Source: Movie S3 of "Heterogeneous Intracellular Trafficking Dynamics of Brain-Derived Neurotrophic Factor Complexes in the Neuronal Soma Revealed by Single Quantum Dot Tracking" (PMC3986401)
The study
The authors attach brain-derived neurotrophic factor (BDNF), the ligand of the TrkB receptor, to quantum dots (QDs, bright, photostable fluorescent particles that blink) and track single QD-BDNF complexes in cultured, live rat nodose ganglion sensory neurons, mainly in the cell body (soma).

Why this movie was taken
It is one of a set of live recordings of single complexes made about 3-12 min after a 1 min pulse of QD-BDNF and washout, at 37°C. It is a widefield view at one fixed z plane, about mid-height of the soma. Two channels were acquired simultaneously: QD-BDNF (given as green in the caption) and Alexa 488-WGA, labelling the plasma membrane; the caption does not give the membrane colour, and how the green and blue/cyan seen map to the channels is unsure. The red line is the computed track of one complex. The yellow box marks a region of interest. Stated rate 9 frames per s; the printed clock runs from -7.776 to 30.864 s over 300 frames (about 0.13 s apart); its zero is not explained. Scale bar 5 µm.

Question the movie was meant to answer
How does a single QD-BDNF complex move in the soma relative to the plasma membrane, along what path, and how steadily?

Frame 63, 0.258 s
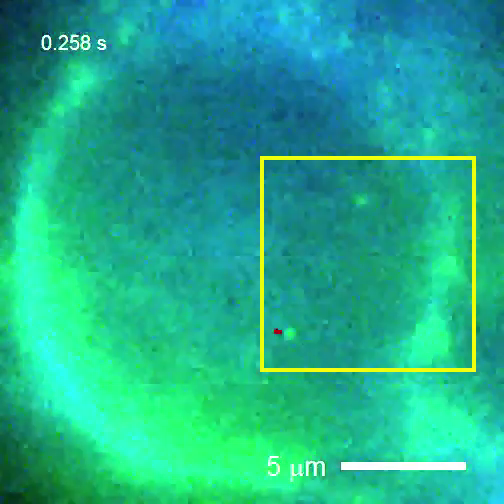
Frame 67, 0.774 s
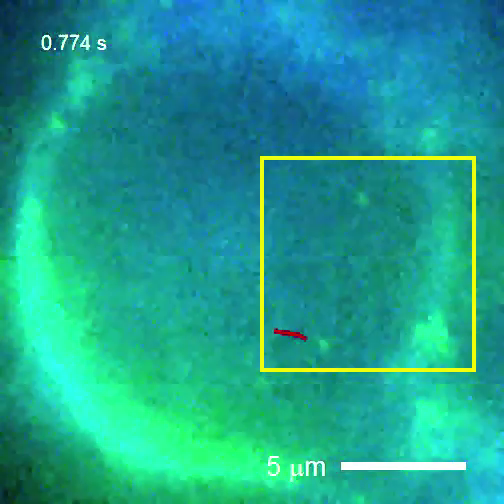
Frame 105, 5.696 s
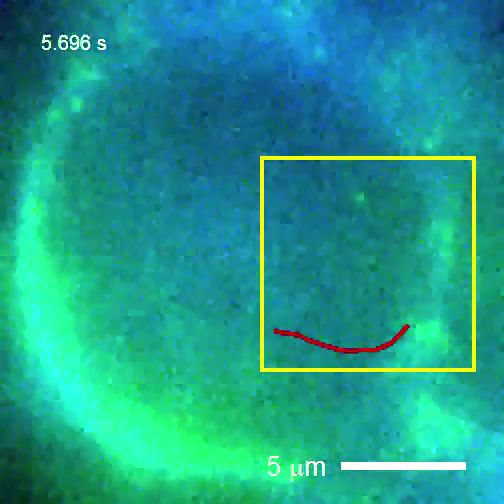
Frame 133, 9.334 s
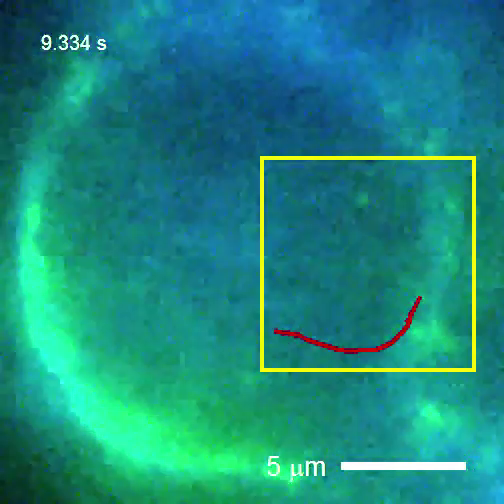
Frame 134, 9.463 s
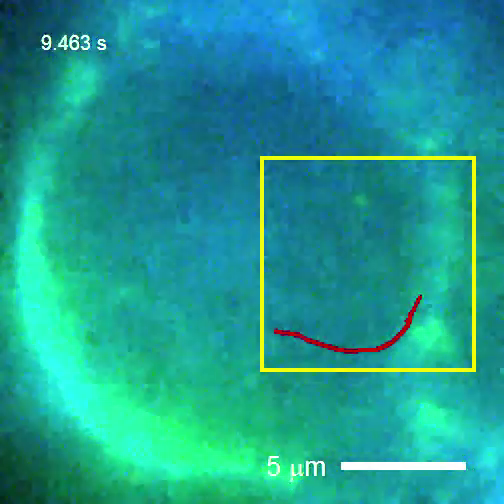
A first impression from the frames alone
An apparently internal BDNF complex is carried outward to the cortex, then along the membrane. Seen: the complex first appears about 5 µm inside the nearest visible membrane, already moving. It heads outward, bends, and then follows the nearer membrane until the track ends at the inner edge of the band at about 12.3 s, with no large reversal. Established: ligand taken up through TrkB is usually pictured as moving inward from the surface, although recycling and outward transport are known. Inference: within minutes of a 1 min pulse, some BDNF endosomes in the soma may be sent back to the periphery or patrol the cortex. This could prolong signalling beneath the membrane or lead to recycling. The entry leg was not seen, and motors and endosomes are unlabelled.

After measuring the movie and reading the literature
Published example of BDNF returning to cell membrane
In this one recording, a single labelled BDNF particle inside a sensory nerve cell body is carried about 9 µm outward to the cell edge and then along it, which is the event the authors chose this movie to show and already plotted as recycling.

What cannot be tested comes first. There is one track in one cell, one focal plane, and no label for motors, endosomes or TrkB. Surface return, mechanism and any general outward tendency are therefore open.

The observation itself is correct. A green spot absent from frames 46-60 appears in frame 61 at 8.5 times the noise and leads the drawn line. A kymograph beside the line shows it moving. Its width in frames 61-69, 0.38-0.64 µm, is near that of a slow internal spot (0.48 µm), so it is in focus at first; later fits are more scattered. Against the blue rim it starts 5.1 µm inside and ends within about 0.2 µm, after a 9.3 µm path. The first 4.8 µm is 81% radial, the last 4.5 µm only 20%. Drift is negligible. Motion is unsteady: 2.5 µm/s, a back-step of roughly 0.5 µm, 0.6 µm/s, a pause of about 3 s, then 0.9 µm/s.

Two measurements limit this. The spot exceeds a time-shifted null in 54 of 95 frames, but in only 10 of 26 on the final leg, so the run along the membrane is the weakest part. And 30% of random straight headings from the same start would be as radial, so the direction alone implies no sorting.

The best explanation is directed outward transport of an internalised complex to the cortex, about 80% for this track. Motors and endosome are inferred; a carrier running beneath the membrane fits as well as fusion. None of the four other movies opened shows a second outward track on the frames viewed, and S2 goes inward, from 0.35 to 5.9 µm. All are chosen examples.

The paper already reports this. Movie S3 is captioned as recycling from within the soma to the plasma membrane. Figure 5D draws the same path, with speeds of 2.5, 0.62, -0.1 and 0.9 µm/s, which I reproduce as 2.54, 0.60, 0.12 and 0.90. The text describes deep origin, long curved paths, pauses, and a complex that appears to remain at the membrane, and says recycling sustains signalling. Rab11-dependent TrkB recycling is discussed elsewhere (PMC6304382). What remains is a radial/tangential split on one track and a fair caution about surface return. Real, but in the source paper; scored low.

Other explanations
1) Cortical patrol without surface return, about 45%. For: the last 4.5 µm is mainly tangential. Against: the track ends 0.1-0.2 µm from the ridge, below resolution, so it cannot be told from arrival; the leg is poorly seen (10/26 frames). 2) Chance heading of a meandering endosome, with no sorting towards the membrane: not excluded and overlaps with rival 1. For: 30% of random straight headings are at least as radial, S5 meanders, S2 goes inward, and the movie was selected. 3) On an upper or lower membrane throughout, about 7%. For: single z plane, start not seen. Against: in focus in frames 61-69 while 5 µm inside, with a fast directed run. 4) Linking error joining two particles at the pause or in weak frames, about 13% for the second leg. For: bright cluster at about (435,328) nearby, 6/13 and 10/26 frames above the null. Against: the kymograph trace leaves the pause without an evident gap; the authors state visual checking of trajectories. 5) Drift: rejected.

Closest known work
PMC3986401 (opened) is the nearest: same event, same movie, same outward interpretation. Left as new is only the radial/tangential split and the caution on surface return. PMC6304382 (opened passages): BDNF regulation of Rab5/Rab11 and local TrkB recycling in hippocampal neurons; same concept, no single-complex somatic track. PMC9008462 (opened passages): same group, QD-BDNF in DRG axons; cites curvilinear active transport in the soma; axonal. PMC3447934 (opened passages): QD-EGF in A549 cells, mostly inward; contrast case. PMC5856830 (search opening only, not opened): TrkA transcytosis in sympathetic neurons.

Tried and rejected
Outward bias as a finding: rejected, 30% of random straight headings match. Drift: at most 0.02 µm in both channels. Duplicate frames: none, minimum frame difference 6.6 grey levels. Raw green view at gain 1.8: saturated, uninformative. Membrane ridge from green: unreliable because of QD clusters and the box; replaced by blue. The per-frame local maximum near the tip often caught the bright cluster in frames 94-139, so those SDs are not used as evidence. Following the spot after the track ends: bright signal at or just outside the end for some tens of frames and later spots further along, but identity after frame 157 cannot be assigned, so 'remains at the membrane' is neither confirmed nor refuted. Channel mapping: blue gives a thin rim, green has spots plus rim haze.

